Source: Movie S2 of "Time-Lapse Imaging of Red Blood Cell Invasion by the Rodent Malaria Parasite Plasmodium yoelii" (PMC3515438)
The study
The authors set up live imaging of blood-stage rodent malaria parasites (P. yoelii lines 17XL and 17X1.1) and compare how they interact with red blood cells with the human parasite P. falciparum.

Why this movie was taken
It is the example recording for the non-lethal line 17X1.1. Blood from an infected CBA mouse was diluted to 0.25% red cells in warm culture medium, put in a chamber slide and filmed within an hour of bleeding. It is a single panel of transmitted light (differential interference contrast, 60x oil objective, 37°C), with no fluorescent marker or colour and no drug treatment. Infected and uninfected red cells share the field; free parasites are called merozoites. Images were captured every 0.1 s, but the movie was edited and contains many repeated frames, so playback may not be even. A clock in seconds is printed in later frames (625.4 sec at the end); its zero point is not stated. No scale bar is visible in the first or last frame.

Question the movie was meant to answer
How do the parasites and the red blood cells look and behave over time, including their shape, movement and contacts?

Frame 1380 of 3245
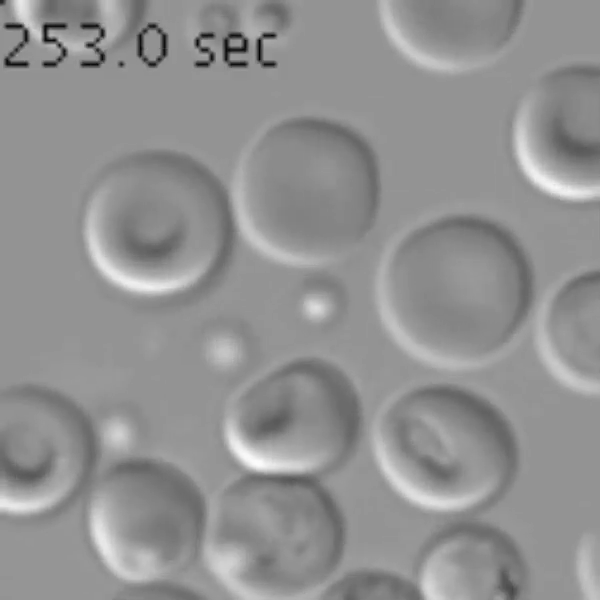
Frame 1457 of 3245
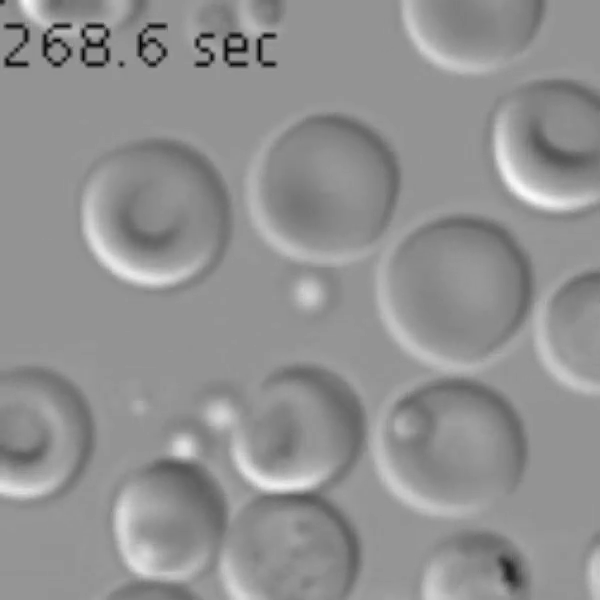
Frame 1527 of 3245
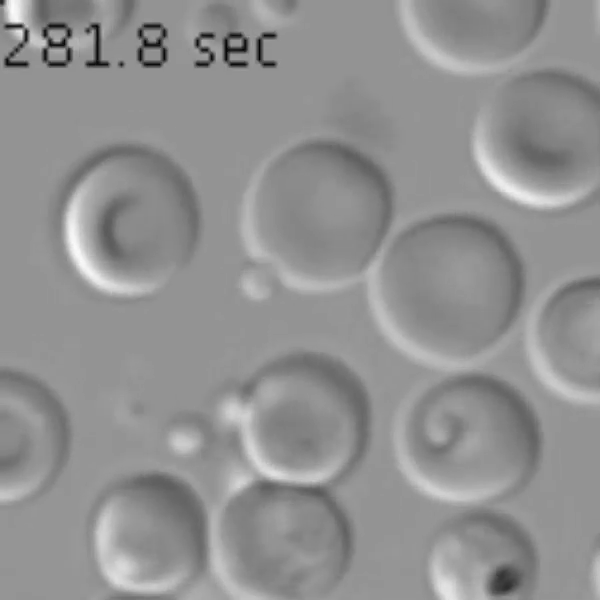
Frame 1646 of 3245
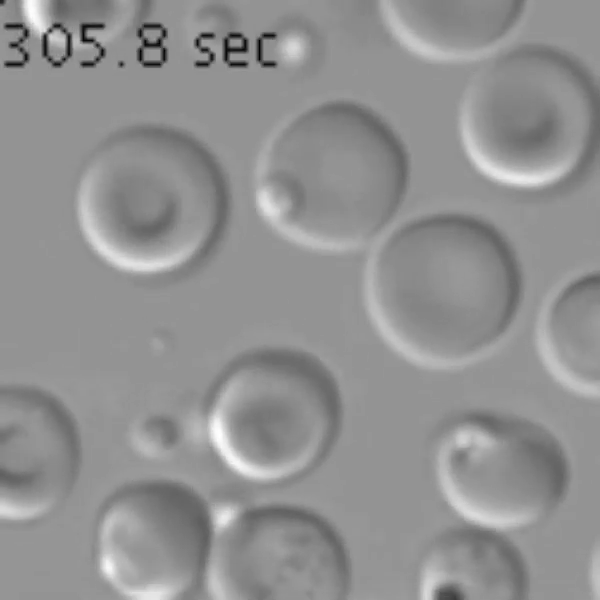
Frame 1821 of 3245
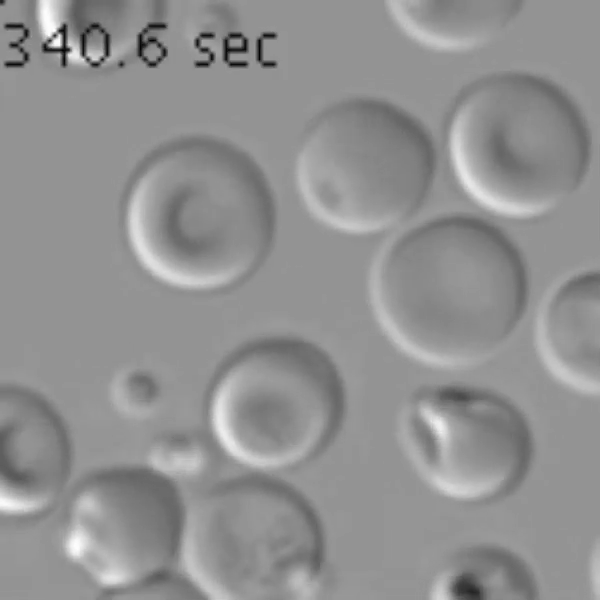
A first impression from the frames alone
Each candidate host deforms in two phases: a fold at once, partial rounding, then sharper collapse after one to two minutes. Seen: the first host folds at 253 s, rounds by 255 to 282 s and refolds deeply by about 311 s. The second folds near 299 s, rounds by 306 s and becomes angular at 391 to 416 s. The third folds at 536 to 551 s, rounds by 560 to 570 s and becomes teardrop-shaped from about 598 s. Many cells with only brief contacts stay smooth. Inference: the first phase may be mechanical wrapping around the parasite and the second a biochemical response, such as calcium entry, ion and water loss or added parasite lipid. The repeated order makes tilting or chance pulling by neighbours a poor sole explanation. P. falciparum hosts crenate after entry, but here distortion takes a few large points rather than many even spikes.

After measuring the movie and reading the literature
Two-step red-cell deformation during invasion, already described
Three of three attacked red cells in this film fold for a few seconds, smooth out at least partly, then shrink into a distorted shape, which matches the sequence of attachment, entry and echinocytosis that this paper already describes, pictures and times.

Nothing in this film tests the proposed cause. Transmitted light cannot separate mechanical wrapping from calcium, water loss or parasite lipid, nor prove that a parasite has entered. What can be checked is the order of shapes.

When a merozoite meets a red cell it grips and wrinkles the membrane while turning its tip inward; the cell relaxes as the parasite enters, then shrinks into a pointed or folded shape, called echinocytosis. By eye, 3 of 3 hosts here fold around the parasite, smooth at least partly, then distort more strongly. Outline tracing supports the late step in 3 of 3: projected area reaches 0.48-0.55 of baseline, against 0.84 and 0.89 in two briefly contacted neighbours.

The measurements are less kind to the first step. Only host 3's fold (0.66) exceeds control variation; hosts 1 and 2 (0.92, 0.83) do not, and circularity misses the fold in all three, so those rest on visible relief. Host 3 recovers only to 0.88. The stated delay of one to two minutes holds for 1 of 3; the other two take about 35-50 s.

Elsewhere the sequence appears in 2 of 4 deforming cells in the 17XL movie; two others fold and stay dimpled, and one of the two positives was angular before contact. One P. falciparum cell follows it. Movie S4 shows hosts 2 and 3 again: host 2 is a ghost by about 705 s and host 3 by about 1187 s, each with a merozoite at its edge.

The source paper already gives the explanation: immediate deformation on attachment, reorientation, internalisation, then echinocytosis 30-70 s later, plotted and tabulated from nine 17X1.1 invasions. Fig. 2B appears, by eye, to show host 2 itself, although its printed times do not fit the movie clock. Few points in P. yoelii against many spikes in P. falciparum is visible there too, but the 17XL cell has several spikes.

Mechanism has been pursued in P. falciparum: early deformation depends on ligands, and light-sheet imaging ties echinocytosis to membrane remodelling, even when entry is blocked, with no link to Gardos inhibition.

Host 1 is the loose end. A round body stays outside and folding lasts over 330 s, beyond the 283 s listed maximum. It may be collapse without entry, a bleb or a second merozoite; one cell cannot decide. The finding is mostly sound but ordinary.

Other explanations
1) Tilting or rotation. FOR: projected area falls, and no 3D test exists. AGAINST: folds converge on the parasite, angles and tethers form, 0 of 2 controls collapse. About 0.03 as sole cause; it probably contributes to area changes.
2) Pulling by neighbours. FOR: host 2's points touch two cells at about 403-427 s. AGAINST: it stays small when a tether is free, and host 1 folds without such tethers. About 0.03 as sole cause.
3) General crenation from light or medium. FOR: one bystander in S3 is crenated from the start and one S1 cell is angular before contact. AGAINST: 0 of 2 controls here collapse. About 0.02-0.04.
4) Deformation without completed entry, host 1. FOR: external round body from about 307 s, no recovery for over 330 s. AGAINST: may be a membrane bleb or second merozoite; merozoites also sit outside lysed hosts 2 and 3. About 0.4 for that one cell.
5) First phase mechanical, second biochemical: not testable here. In P. falciparum the first phase also depends on ligands and Gardos inhibition had no link to echinocytosis.

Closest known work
NEAREST: PMC3515438 (opened; the source): same film, same sequence, kinetics measured in 9 17X1.1 invasions. Left as new: only an outline-area trace for 3 cells and the prolonged folding of host 1; no new phase or mechanism.
PMC4344246 (passages opened), P. falciparum 2015: pre-invasion deformation, internalisation, echinocytosis 31-38 s after entry; stronger deformation in invaders; credits the three stages to P. knowlesi (Dvorak 1975). Differs: human parasite, recovery in 5-10 min.
PMC8206130 (passages opened), 2021 lattice light-sheet, P. falciparum: folds, recoil with calcium flux, rise in reduced volume, echinocytosis even when R1 or cytochalasin D blocks entry, no link to Gardos inhibition, membrane-remodelling/rhoptry model.
Word searches only: PMC6033891 (no echinocytosis passage), PMC8079763 (no match). Abstract only: PMC10113305 (PIEZO1).

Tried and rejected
Gradient-threshold plus watershed segmentation broke on DIC shading. A first contour run returned nothing and was rewritten. Circularity and solidity did not detect the first fold; only host 3's area did beyond control range. Rejected as sole causes: rotation, neighbour pulling, global crenation, repeated frames. Template matching of Fig. 2B was not possible because figures are not in the sandbox. Not run: outline tracing in S1, S3 and S4; tracing of more than 2 control cells.

